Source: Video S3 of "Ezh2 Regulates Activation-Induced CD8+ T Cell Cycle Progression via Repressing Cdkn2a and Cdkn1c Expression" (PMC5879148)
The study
The authors delete Ezh2, a histone H3K27 methyltransferase, in mouse T cells and test what it does when naïve CD8+ T cells are activated. Two knockouts are used: Ezh2-c-KO (Cd4Cre, deleted during thymocyte development) and Ezh2-g-KO (GzmbCre, deletion only after activation, and not in every cell).

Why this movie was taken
To follow individual knockout cells directly over time; companion movies show wild type and the other knockout. The genotype here is unsure: the caption heading says Ezh2-g-KO, its text says Ezh2-c-KO. Purified naïve cells were stimulated in a dish with plate-coated anti-CD3 plus soluble anti-CD28, at 37°C. Single panel: DIC (grey) overlaid with CellTrace Far Red, a dye loaded into the cells before stimulation (red). Confocal microscope, 40× oil objective, one frame every 10 min. The clock is hh:mm after stimulation, 24:56 to 43:46. Scale bar 30 µm. Arrowheads were added by the authors to mark a representative tracked cell.

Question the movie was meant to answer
Does the tracked cell divide during the recording, and if so, when and how often?

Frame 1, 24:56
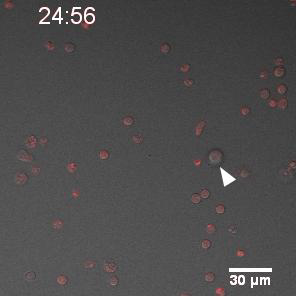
These are purified mouse CD8+ T cells about a day after the dish began to mimic an antigen-presenting cell: plate-bound anti-CD3 engages the T cell receptor and soluble anti-CD28 supplies costimulation. In normal naïve CD8+ cells, these signals drive exit from quiescence. Myc and mTOR activity build cell mass over roughly the first day, then the cells enter S phase, divide first at about 24 to 40 hours, and cycle quickly afterwards. Ezh2 places the repressive H3K27me3 mark, which helps silence genes including cell-cycle inhibitors such as Cdkn2a, so its loss could stall division or cost survival. With GzmbCre, some cells may still retain Ezh2. CellTrace binds proteins covalently and is shared between daughters, so each division should roughly halve it per cell.

The population is now unevenly activated. The tracked cell has grown into a round blast about 10 µm across, while most neighbours measure about 6 to 8 µm. It is single, with no cleavage furrow, and probably in its first cycle. Its dye looks weak, probably spread through a larger volume or partly out of focus, so dimness alone does not prove an earlier division. Several small, bright, shrunken cells nearby are probably dying or never activated.

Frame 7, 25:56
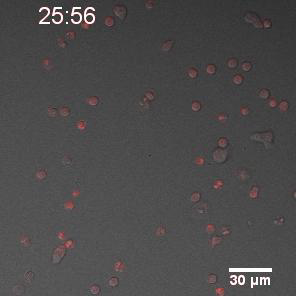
The tracked cell is still in interphase, with no division in this hour. It remains a single blast about 10 µm across, becoming briefly oval around 25:06 to 25:16 and then rounding again. Because it regains a round outline without a furrow, this is probably cortical actin remodelling rather than mitosis. The small, dye-bright cell touching it at 25:56 is a newly arrived neighbour, not a daughter, since the blast has lost no volume.

The blast barely moves, perhaps held by TCR contacts with the anti-CD3 coat. Many small round cells shift position widely between frames, probably drifting because they are loosely attached.

Other large, dye-poor blasts have entered the field, and several are elongated or carry protrusions, so activation, growth and polarisation are not confined to the tracked cell. Their shared dimness fits dye spread through a two- to threefold larger volume, although earlier divisions remain possible.

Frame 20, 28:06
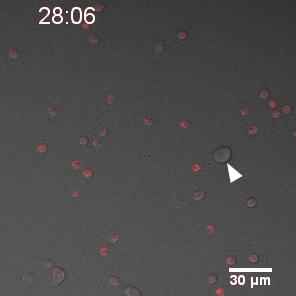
The tracked blast is still growing in interphase and has not divided. It has enlarged from about 10 µm across to roughly 11 by 12 µm, staying a single body with no furrow and no daughter beside it. If it remains near-spherical, this is a volume gain of roughly 40 to 50%, though some of it could be flattening onto the anti-CD3 coat. Such growth fits continued Myc- and mTOR-driven biosynthesis, so any Ezh2 loss has not stopped this cell from building mass. It is now slightly oval, as it was briefly before. That could be cortical remodelling or the approach to mitosis, and without visible chromosomes the two cannot be separated.

A polarised blast lay close by around 27:26 to 27:46 and then left. It approached as a separate cell, so it is not a daughter. The small cells still come and go, and the thinner field at 28:06 probably reflects drift rather than measurable death.

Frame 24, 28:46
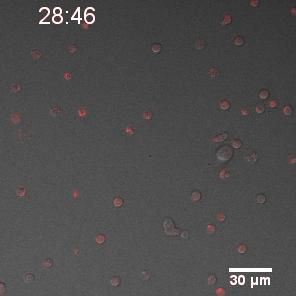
The tracked blast is still one undivided interphase cell, and its cortex is reshaping without splitting. Its long axis swings by 28:16, then the cell becomes rounder, with no furrow and no clear net change from about 11 by 12 µm. This makes the oval at 28:06 look like actin-driven remodelling, not anaphase elongation, which should have led to cleavage within these 40 minutes. Preparation for mitosis, including the final rounding, cannot be excluded without a DNA marker. A size plateau this short is also uninformative, because growth is slow.

The small cells now gathered around the blast are not daughters: they arrive separately, carry stronger CellTrace than the blast, and leave its volume intact. One is elongated, so even a smaller, dye-rich cell can polarise, probably as it crawls.

Elsewhere, a large, dye-poor blast has entered with a tapered extension reaching a small, pale round body. This is probably a migrating cell with a trailing uropod touching a neighbour; a detached fragment or an unequal division is possible but unsupported by one frame.

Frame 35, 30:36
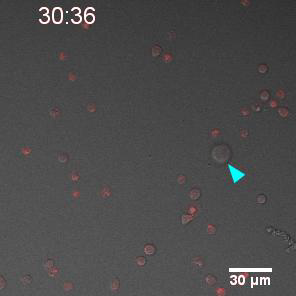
The tracked blast has probably rounded up for its first mitosis, after an hour of rapid reshaping. It stays a single body about 11 to 12 µm across through 29:26, then turns irregular, with a blurred lobe on one side at 29:36. By 29:56 and 30:06 it is a compact, round cell about 10 to 11 µm across. From 30:16 it broadens, and by 30:26 to 30:36 it is one smooth, circular body 13 to 14 µm across, the outline expected when the mitotic cortex tightens and adhesion loosens. The authors switch to a different arrowhead at 30:36, which in the companion captions marks a cell undergoing its first division.

The large, equally dye-poor cell touching it at 29:56 is a visitor, not a daughter. It lies about 38 µm away at 29:46, arrives, and then leaves along a nearly straight path at roughly 4 to 5 µm/min, reaching the far side of the field by 30:26 while the tracked cell stays put.

Biosynthesis could not widen the cell this much in half an hour. Rounding up, some mitotic swelling and a changed focal height probably contribute. Without a DNA marker, spreading on the anti-CD3 coat is still possible, but the circular outline makes it less likely. These swings also make the earlier 40 to 50% volume gain less secure.

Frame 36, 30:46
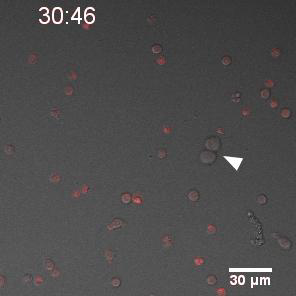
The tracked blast has most likely just divided, between 30:36 and 30:46. The single smooth, round body about 13 to 14 µm across has become two touching, similarly dye-poor cells, each about 10 to 11 µm. Halving the mother's volume predicts daughters near 11 µm, so volume is roughly conserved and the split nearly equal. The authors' marking of the round cell just before also fits. Anaphase and furrowing by the actomyosin ring probably fell between frames. The CellTrace intensity does not drop across the split, as expected when each daughter inherits half the dye in half the volume.

A second blast arriving, or two cells unstacking, is less likely, because no large dye-poor cell was close by in the preceding frame, but the furrow itself was not seen.

About 30.7 h is a normal time for a first division, so any Ezh2 loss has not blocked mitosis in this cell.

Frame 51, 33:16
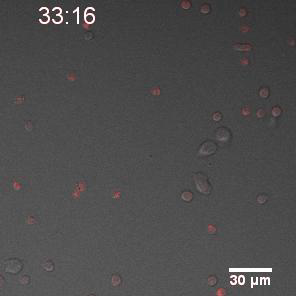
The tracked blast's two probable daughters are now in interphase of their next cycle, and neither has divided again in these 2.5 hours. They stay a matched, dye-poor pair, each about 10 to 11 µm across, and draw apart slightly, from about 10 to 14 µm between centres. Their persistence together strengthens the division reading over a chance meeting. Abscission has probably finished, though a midbody bridge would be too thin to resolve here. In other CD8+ cells the cycles after the first division averaged 13.4 hours, with a spread of about 5 (PMC4346633), so this pause is expected and is not evidence of an Ezh2-loss arrest.

The daughters are round most of the time but reshape in short bursts. One is briefly pointed at 31:46. The other becomes pointed at 32:06 and teardrop-shaped at 32:16, is round again at 32:26, and is teardrop-shaped once more at 33:16 with its tip pointing away from its sister. Each shape lasts only one or two frames, so actin-driven polarity is probably starting and collapsing rather than settling into a crawl.

The large, elongated blast nearby arrived separately and changes position and shape quickly, so it is a motile visitor, not a third daughter.

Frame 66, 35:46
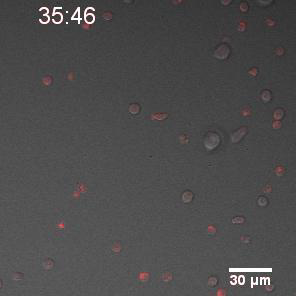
The two daughters are still in interphase about five hours after the probable division. The authors now mark both with arrowheads at 33:36, which supports the sister reading. Neither shows a furrow, and no new matched pair appears, so the second cycle is still under way, as expected this early.

The teardrop shape did not last: that daughter rounds by 33:36 while its sister briefly becomes pointed, and both are round by 34:06. The cortex is probably reshaping in short bursts rather than holding a stable crawling polarity. The sisters' separation also reverses, with centres closing from about 13 µm to 9 to 10 µm, and their outlines overlap from 34:36.

At 35:16 one sister blurs, probably rising out of focus, and by 35:46 a single round cell of 11 to 12 µm remains in clear view, with a halo. The sister is either stacked above it or has crawled off. The elongated cell about 20 µm away is a candidate, but it looks smaller and more dye-rich. Death or fusion is not supported.

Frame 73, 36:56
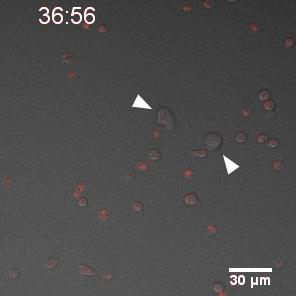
The two daughters are still in interphase, and the missing sister was stacked above its partner rather than lost. It emerges as a blurred body beside the focused cell at 35:56, shifts around it through 36:16, and comes back into focus by 36:36. This is not a second division: the mate emerges without a furrow, and both bodies are about 12 µm across, whereas halving one cell of that size would give daughters nearer 9 to 10 µm. Each is also slightly wider than the 10 to 11 µm seen at birth, which suggests regrowth in the second cycle, though spreading could contribute.

The sisters then part. One stays put, perhaps held by anti-CD3, while the other moves over 20 µm between 36:46 and 36:56, leaving their centres nearly 40 µm apart. The mover is now elongated, with a narrow end toward its sister, as expected of a crawling T cell trailing a uropod, though drift may have helped. The wide separation makes it very likely that abscission is complete.

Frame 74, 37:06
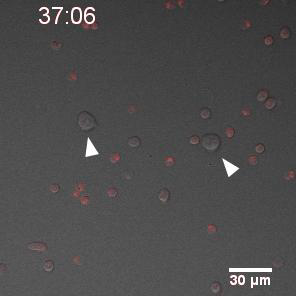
The two daughters are still undivided about 6.3 hours after the probable mitosis, and they are now fully independent cells. The mover has travelled roughly 55 µm in ten minutes, leaving the sisters almost 90 µm apart, while its partner has hardly shifted and is probably still held on the anti-CD3 coat. Each is a single, dye-poor body about 12 to 13 µm across with no furrow, consistent with growth in a second interphase.

The mover's average speed, about 5 to 6 µm/min, is within the range of crawling activated T cells. Its neighbours do not share one displacement over this step, so a general flow carrying much of the field is unlikely. The mover has nevertheless rounded up by 37:06, and another large blast crossed the field in a similar direction at 4 to 5 µm/min around 30:00, so weak flow acting on a detached blast remains possible. Crawling is the better guess, but a ten-minute interval does not settle it. Such a long jump also makes its identity depend partly on the authors' arrowhead, though its size and weak CellTrace match its sister's.

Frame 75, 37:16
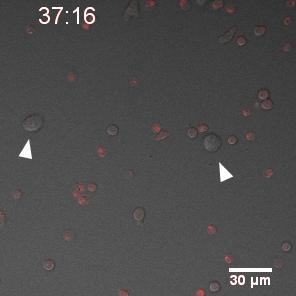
Neither daughter has divided about 6.5 hours after the probable mitosis, and both still look like interphase blasts in a second cycle. The stationary sister shifts only about 1 µm and stays round, 12 to 13 µm across, as expected if TCR contacts hold it on the anti-CD3 coat. The mover travels nearly 40 µm further away, leaving the sisters about 125 µm apart, and is now a slightly oval single body about 12 by 14 µm. It has no furrow, so this stretch is probably cortical reshaping or spreading rather than anaphase.

Its average speed, nearly 4 µm/min, is lower than before but keeps the same direction. The small neighbours again show no common displacement, and a dye-rich cluster stays put. This argues against a field-wide drift, so the sustained, directed path is more like crawling, although the mover lacks a clear uropod and flow acting only on poorly attached cells cannot be excluded. Two dye-poor, elongated blasts elsewhere show that other activated cells are polarised.

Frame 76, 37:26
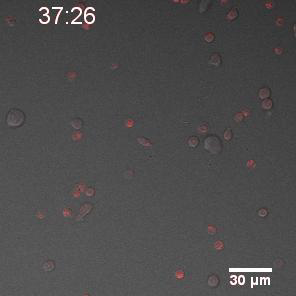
Neither daughter has divided by about 6.7 hours after the probable mitosis, and both still look like interphase blasts in their second cycle. The mover, oval at 37:16, is round again at about 13 µm, a single body with no sister beside it. Its elongation was therefore cortical reshaping rather than anaphase. Rounding could also precede mitosis, but without a DNA marker this brief change does not show it. The stationary daughter shifts by only about 1 µm and looks slightly oval, without a furrow, still consistent with adhesion to the anti-CD3 coat.

The mover has slowed to roughly 12 µm in ten minutes, just over 1 µm/min, while keeping its general direction, and the sisters are now nearly 140 µm apart. Slowing fits either pausing of a crawling cell or weaker drift; its round shape gives no sign of polarity. The authors' arrowheads are gone, so identity now rests on matching size, position and weak CellTrace.

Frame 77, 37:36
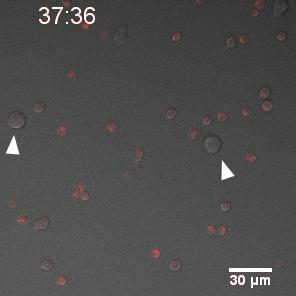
Neither daughter has divided about 6.8 hours after the probable mitosis, and the mover has now all but stopped. It shifts only about 2 µm, slightly back toward its sister, and stays a round, dye-poor body about 13 µm across. The authors' arrowheads mark both cells again, which strengthens the identity that had rested on size and position alone.

Several small neighbours still appear to be displaced by 10 µm or more, so a general loss of drift does not easily explain the halt. The mover has probably adhered again, perhaps through TCR contacts with the anti-CD3 coat, which in other T cells deliver a stop signal. A crawling pause is also possible.

The stationary daughter keeps its place and its 12 to 13 µm width without a furrow, so both sisters still look like second-cycle interphase blasts. Two small, dye-rich cells below it now sit side by side, but both were already present separately, so they are not newborn sisters.

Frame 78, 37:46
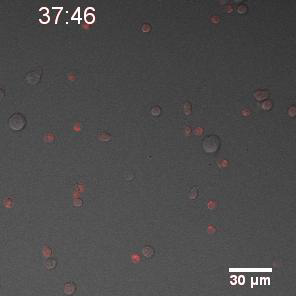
Both daughters are now anchored and still undivided about 7 hours after the probable mitosis. Each shifts only 1 to 2 µm and stays a round, dye-poor body 12 to 13 µm across, with no furrow or new partner, so second-cycle interphase remains the best reading. Seven hours is short of the 13-hour average cycle measured in other early-generation CD8+ cells (PMC4346633), so there is no delay to explain.

The mover's halt has now lasted two intervals. Smaller cells around the sisters still come and go, but not along one shared direction, so the halt cannot be read as the end of a common flow. Renewed attachment, probably to the anti-CD3 coat, fits best.

The two dye-rich cells that had come together are no longer paired, consistent with a chance meeting. A dye-poor blast with a pointed edge now lies near the mover; it is probably a migrating or drifting visitor, since the mover has lost no size.

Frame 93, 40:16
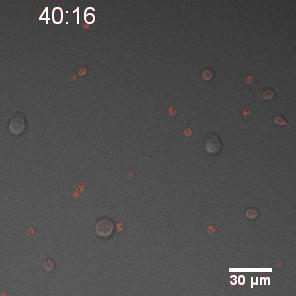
Both daughters are still undivided about 9.5 hours after the probable mitosis, which is not late: cycles averaged 13.4 hours in other early-generation CD8+ cells (PMC4346633). They remain anchored almost 140 µm apart, shifting only a few µm while smaller cells come and go, which fits continued adhesion to the anti-CD3 coat. Their CellTrace sinks to the displayed background by about 39:56 without a division, while a settled dye-rich cell keeps its brightness. Dilution by growth and loss of labelled protein are therefore likelier than bleaching.

Anchoring has not stilled their cortex. A small, blurred, weakly labelled body touches the first-stationary daughter from about 38:26 to 39:06, so its uneven outline then is mostly contact. The daughter itself broadens at 39:16 to 39:26 and is round again by 39:36. At 40:16 both daughters are elongated, roughly 12 by 14 to 15 µm, and the mover has a small pointed tip. With no furrow, this is probably actin-driven spreading or polarisation, although an approach to mitosis cannot be excluded.

A third blast, about 14 µm across with slightly more CellTrace, arrived separately and has stayed nearly still since 38:56. It elongates briefly at 39:36 to 39:46 and then rounds again, so it reshapes as the daughters do and is probably a large interphase cell. A small dye-rich cell touches it in several frames, with no visible effect so far.

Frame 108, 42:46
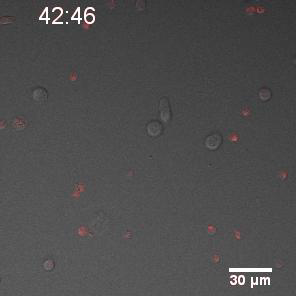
Both daughters have divided, about an hour apart, completing second cycles of roughly 10 and 11 hours. Any Ezh2 loss has therefore not stopped this lineage from cycling, and the pace is no slower than the 13-hour average reported for other early-generation CD8+ cells (PMC4346633).

The mover goes first. It is a smooth, round cell about 14 µm across at 40:36, where the authors mark it, and by 40:46 two equal, touching, dye-poor cells of about 11 µm occupy the same place, as volume halving predicts. This pair shifts about 20 µm together, overlaps in depth around 41:06 and is still two cells about 16 µm apart at 41:36. Afterwards one stays and the other is lost from view.

The stationary daughter elongates at 40:46 to 41:06, then holds a round outline from 41:16 and is about 14 µm across at 41:36, where it is marked. By 41:46 it is two touching cells, each bearing a bleb or short protrusion, as cells often do while finishing cytokinesis. Both are about 11 µm by 42:06 and stay paired to 42:36. By 42:46 one remains and its sister has moved off, perhaps into the dye-poor pair about 40 µm away, whose other member resembles an elongated visitor seen at 42:36.

The third blast collapses between 40:26 and 40:36 into a shrunken, granular body and then fades to a ghost in place, so it probably died. A small dye-rich cell was touching it just before, but contact is no proof of killing, and one death cannot be attributed to Ezh2 loss.

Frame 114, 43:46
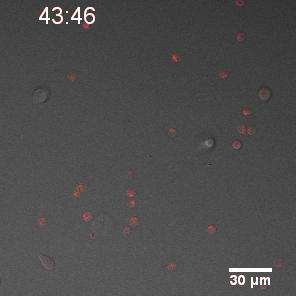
The tracked lineage ends the recording without a visible third division, as expected two to three hours after its second ones. The remaining descendant of the stationary daughter stays anchored but reshapes quickly. It is round at 42:46, compact at 43:06, drawn out to about 15 µm by 43:16, then compact again with a tapered tail at 43:46. This is probably an actin-driven crawling attempt against adhesion to the anti-CD3 coat. Early shrinkage before death is possible, though re-extending after the first compaction argues against it. The mover's remaining descendant also stays in place and undivided, round at first and slightly pointed by 43:36.

The dye-poor pair seems to travel nearly 50 µm by 42:56. By 43:06 two such cells are apart, one touching the mover's descendant and one elongated elsewhere, so the pair was not caught in cytokinesis; whether it included the missing sister is unresolved. A smaller activated cell also turns from round to elongated between 43:16 and 43:46, while the ghost stays put, supporting death.

Overall, the tracked cell divided between 30:36 and 30:46, and its daughters between 40:36 and 40:46 and between 41:36 and 41:46. Any Ezh2 loss therefore did not block two rounds here, but the uncertain genotype, and possible retention of Ezh2, limit that conclusion.

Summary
Anti-CD3 and anti-CD28 engage the T cell receptor and CD28, pushing naïve CD8+ cells out of quiescence to grow and then divide. Activation is uneven: most neighbours stay small and rich in CellTrace, while a minority become large, dye-poor blasts. The tracked blast is about 10 µm across at 24:56, reshapes its cortex repeatedly, meets a passing blast at 29:56, and rounds up to 13 to 14 µm by 30:36. It is replaced by two matched cells of 10 to 11 µm at 30:46. These sisters stay together, briefly stack around 35:46 and regrow. Around 36:46 to 37:26 one travels over 100 µm, more likely by crawling than by a general flow, then becomes anchored; its sister stays nearly in place, probably held by anti-CD3. Both enlarge, round up to about 14 µm and divide, the mover between 40:36 and 40:46 and the stationary sister between 41:36 and 41:46. A third blast probably dies between 40:26 and 40:36. By 43:46 the stationary daughter's remaining descendant is compact with a tapered tail, either crawling or starting to shrink.

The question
Yes. The tracked cell divides once, at 30:36 to 30:46, and both daughters divide again after about 10 and 11 hours, giving two rounds. The movie answers this well. In each case one smooth, round cell becomes two touching, equal cells in the next frame, and the authors mark the round cell just before. Furrows fall between ten-minute frames, and not all granddaughters can be followed. CellTrace cannot confirm the count: the lineage's signal falls through interphase and reaches the displayed background by about 39:56, before the second divisions, while a settled dye-rich cell keeps its brightness. It also cannot exclude a division before recording.

The wild-type cell in the companion movie first divides near 26:30, and its daughters divide about 10.2 and 10.5 hours later. This lineage is therefore about four hours later in its first division but similar in its second cycle. The other knockout movie is far slower, with a first division near 64:10 and second cycles of about 16 and 19 hours. One lineage per movie, conflicting captions and possible retained Ezh2 mean that these differences cannot establish a knockout's general effect.

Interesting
1. The sisters divide about an hour apart despite lying roughly 140 µm apart. This could reflect cell-cycle machinery inherited from the mother: in other CD8+ cells, siblings' cycle times were strongly correlated while unrelated cells in the same wells were not (PMC4346633). Confidence is moderate for the timing pattern and low for its cause, from one pair. Tracking many sister and unrelated pairs with a FUCCI cell-cycle reporter would test it.

2. One sister stays anchored while the other travels far, then stops. They may differ in TCR or integrin adhesion, perhaps inherited unequally, or one may simply have detached. The displacement is secure; its cause is not. Small neighbours share no common shift during the journey, which argues against a field-wide flow, but other large blasts cross the field in a similar direction. Beads to measure flow, LFA-1 blockade and different anti-CD3 densities could separate these.

3. A large blast probably dies, and a second-generation cell becomes compact late on. Growth and division may therefore not secure survival, possibly through loss of Ezh2 repression of inhibitor or death genes; Ezh2 inhibition raised BIM and reduced survival in CD8+ cells in another setting (PMC8683156). The blast's death is fairly likely; any Ezh2 link is a guess. Annexin V and caspase imaging, matched wild type, per-cell H3K27me3 staining and Cdkn2a or Bim deletion would test it.

